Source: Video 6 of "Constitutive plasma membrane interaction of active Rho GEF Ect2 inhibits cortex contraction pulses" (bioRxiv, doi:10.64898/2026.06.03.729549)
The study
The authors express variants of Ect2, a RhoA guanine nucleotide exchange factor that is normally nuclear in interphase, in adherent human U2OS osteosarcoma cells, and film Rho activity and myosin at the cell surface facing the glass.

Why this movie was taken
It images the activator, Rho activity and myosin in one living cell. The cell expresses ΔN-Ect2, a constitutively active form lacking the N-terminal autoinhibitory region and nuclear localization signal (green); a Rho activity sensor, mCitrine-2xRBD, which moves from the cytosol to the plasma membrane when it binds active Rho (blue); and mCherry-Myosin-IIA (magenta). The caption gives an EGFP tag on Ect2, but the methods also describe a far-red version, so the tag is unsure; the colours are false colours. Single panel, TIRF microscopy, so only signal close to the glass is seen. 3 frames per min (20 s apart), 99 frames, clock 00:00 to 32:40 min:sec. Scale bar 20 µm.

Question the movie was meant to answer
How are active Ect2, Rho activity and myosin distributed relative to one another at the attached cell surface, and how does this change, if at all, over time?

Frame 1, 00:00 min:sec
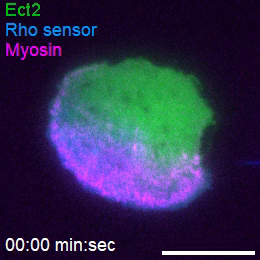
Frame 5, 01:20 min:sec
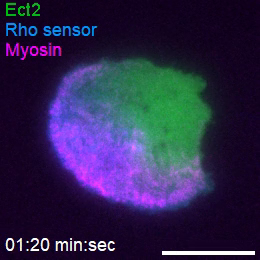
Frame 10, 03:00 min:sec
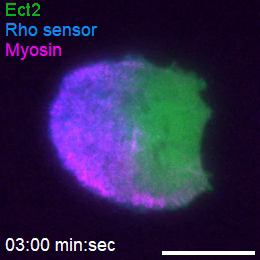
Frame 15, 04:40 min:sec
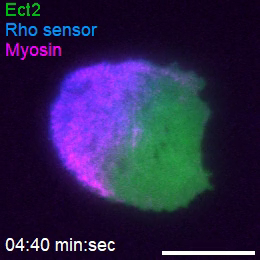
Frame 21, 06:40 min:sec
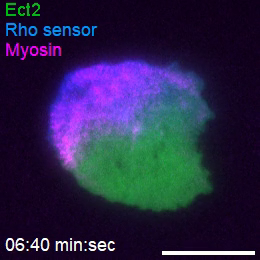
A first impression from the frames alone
Ect2 signal looks smooth with fixed holes, so the Ect2 wave could partly be cytosol excluded by dense cortex. Seen: Ect2 is smooth and nearly textureless, broken by small dark spots, some of which reappear at the same places on successive laps (around 08:00 and 25:00). Rho sensor and myosin are granular. Known: TIRF also excites cytosol close to the membrane. Inference: a thick actomyosin cortex or a small lift could push cytosolic Ect2 out of the evanescent field and produce part of the antiphase without regulated unbinding. Against a complete explanation, Ect2 returns among leftover myosin at the tail, and Rho sensor is bright where Ect2 is dim.

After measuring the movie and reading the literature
Does Ect2's wave follow the tilting cell?
The fixed dark spots in the Ect2 signal are real in this one cell, but they do not show that the Ect2 wave is cytosol pushed out by dense cortex; in a different single cell the body leans away from the myosin, which could shift some cytosolic Ect2, and no inert dye was filmed in a rotating cell to say how much.

The deciding test, an inert protein in a rotating cell, is absent from the material, so the cause of the Ect2 wave stays open.

Cells expressing active Ect2 carry a zone of active Rho and myosin that circles the attached surface, with Ect2 bright on the opposite side. The first reader saw smooth Ect2 with fixed dark spots and asked whether part of its wave is only cytosol pushed out by dense cortex.

In this one cell the spots are real: they return one lap later (r=0.85; 9 of the 12 deepest clearly). They probably stay while the Rho zone lies over them, though a strong colour correction weakens this. Each dims Ect2 by less than 20 %, the wave by about 60 %, so the spots say little about the wave. Nor does smoothness point to cytosol: plain EGFP is rougher than Ect2, in one spread cell. The sensor's granular look is absent from its separate image of one frame, although its grain persists for 80 s in the merged movie.

Exclusion by dense myosin predicts that Ect2 is lowest where and when myosin is highest. Here Ect2 bottoms shortly after Rho and 20-60 s before myosin; at equal myosin it is higher at the tail; and it is not lower on myosin grains, a test limited by compression. But this is one cell. In Movie 5 Ect2 bottoms 4-7 frames after Rho, late enough to match a myosin peak, which was not imaged there. F-actin was not imaged anywhere. Exclusion is therefore disfavoured as the main cause, not ruled out. Simple lift is contradicted because Rho sensor and myosin brighten. Cytosolic GEF-H1 and ΔPBC-Ect2 rise with Rho in faster pulses, which is indirect.

A geometric cause also needs that control. In the one confocal cell the body leans away from myosin (phases 171 degrees apart; outline r about -0.94). Ect2 above the base follows at the rims but not in the middle (3 of 8 columns). Whether this reaches the TIRF layer is untested; Ect2 edges are as sharp as the sensor's, against a large effect, while the weaker modulation at the centre would fit it.

The paper plots the antiphase and the rocking separately (Figs 3, S3) and, in the text read, does not link them or discuss exclusion. Cortical exclusion of large complexes (PMC9390997) and cytosolic references for geometry are known. This is a fair missing-control point, not a discovery: a real Ect2 redistribution is the best guess, at about 50 %.

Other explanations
A. Leaning body moves cytosolic volume (main cause about 20 %). For: in 1 of 1 confocal cell the body outline opposes basal myosin (r=-0.91 to -0.95; fitted phases 171 degrees apart). Ect2 about 4-6 µm up (scale inferred from Fig. 3G) opposes myosin within 25 degrees in 3 of 8 columns, all at the rims. Against: the other 5 columns do not (phases 22, -21, 110-113 degrees); the confocal Ect2 centroid gave only -0.78 at zero lag and was best, -0.92, at 6 frames; about two laps; side projection; TIRF should be little affected by thickness; Ect2 edges no hazier than sensor edges.
B. Dense cortex, myosin or F-actin, excludes cytosolic Ect2 (main cause about 12 %; a minor part not excluded). For: the Movie 5 lag; strong correlation with myosin (-0.9); PMC9390997. Against: points 3 and 4. GEF-H1 (reported as cytosolic) rises with Rho (Movie 5, median r=0.72), as does ΔPBC-Ect2 (Fig. 4H; over the whole cell median r=0.50, range of quartiles 0.04-0.74); EGFP shows no consistent response (median r=0.07, quartiles -0.18 to 0.30). These pulses are faster and weak in the EGFP cell, so indirect.
C. Lift of the membrane (about 2 %): opposite sign for Rho and myosin. Common-mode changes in non-rotating regions are in phase (2 of 2).
D. Display artefact, bleaching or spill (about 3 %): Fig. S3B shows the antiphase per channel; Movie 5 repeats it.
E. Something else or a mix with no dominant part (about 13 %): untested.

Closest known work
Nearest, opened: PMC9390997 (passages). RNA-binding protein complexes are partly excluded from 100-200 nm next to the membrane, less so after actin disruption; soluble EGFP and mCherry show no displacement in U2OS. Same: cortex exclusion. Differs: static, large complexes, no Rho wave, not Ect2.
PMC11378911 (passages): cell geometry biases RhoA reporters; uses a cytosolic miRFP680 reference. Same: the geometry problem and the kind of control missing here. Differs: endothelial motility, no Ect2 wave.
PMC9206115 (opened; one RGA-3/4 passage returned): Ect2 with RGA-3/4 makes Rho/F-actin waves in oocytes; no antiphase passage returned.
PMC5177604 (opened; search words gave no match): ECT2 membrane association in cytokinesis.
Not opened: PMC7710677, PMC2851664.
Left as new: only the pairing of the lean with the Ect2 antiphase, from 1 confocal cell.

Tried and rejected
Full three-colour unmixing gave negative Ect2 in the Rho zone; replaced by green with several spill corrections. No correction already gives minimum/maximum 0.40 in the Fig. S3B box, close to about 0.45 read from the figure. The first Rho-zone mask was too small and gave undefined values; relaxed in a check, where the static-map shift control returned nothing. Temporal correlation of basal Ect2 with basal myosin in Movie 4 was weak (-0.41 to 0.14); a fit at the rotation period (55 frames) gave within 25 degrees of antiphase in 4 of 8 columns and 119-141 degrees in the other 4. Movie 7 sensor values are a proxy from a colour table; its pixelwise r is approximate. The radial test fits both lean and a peripheral wave.

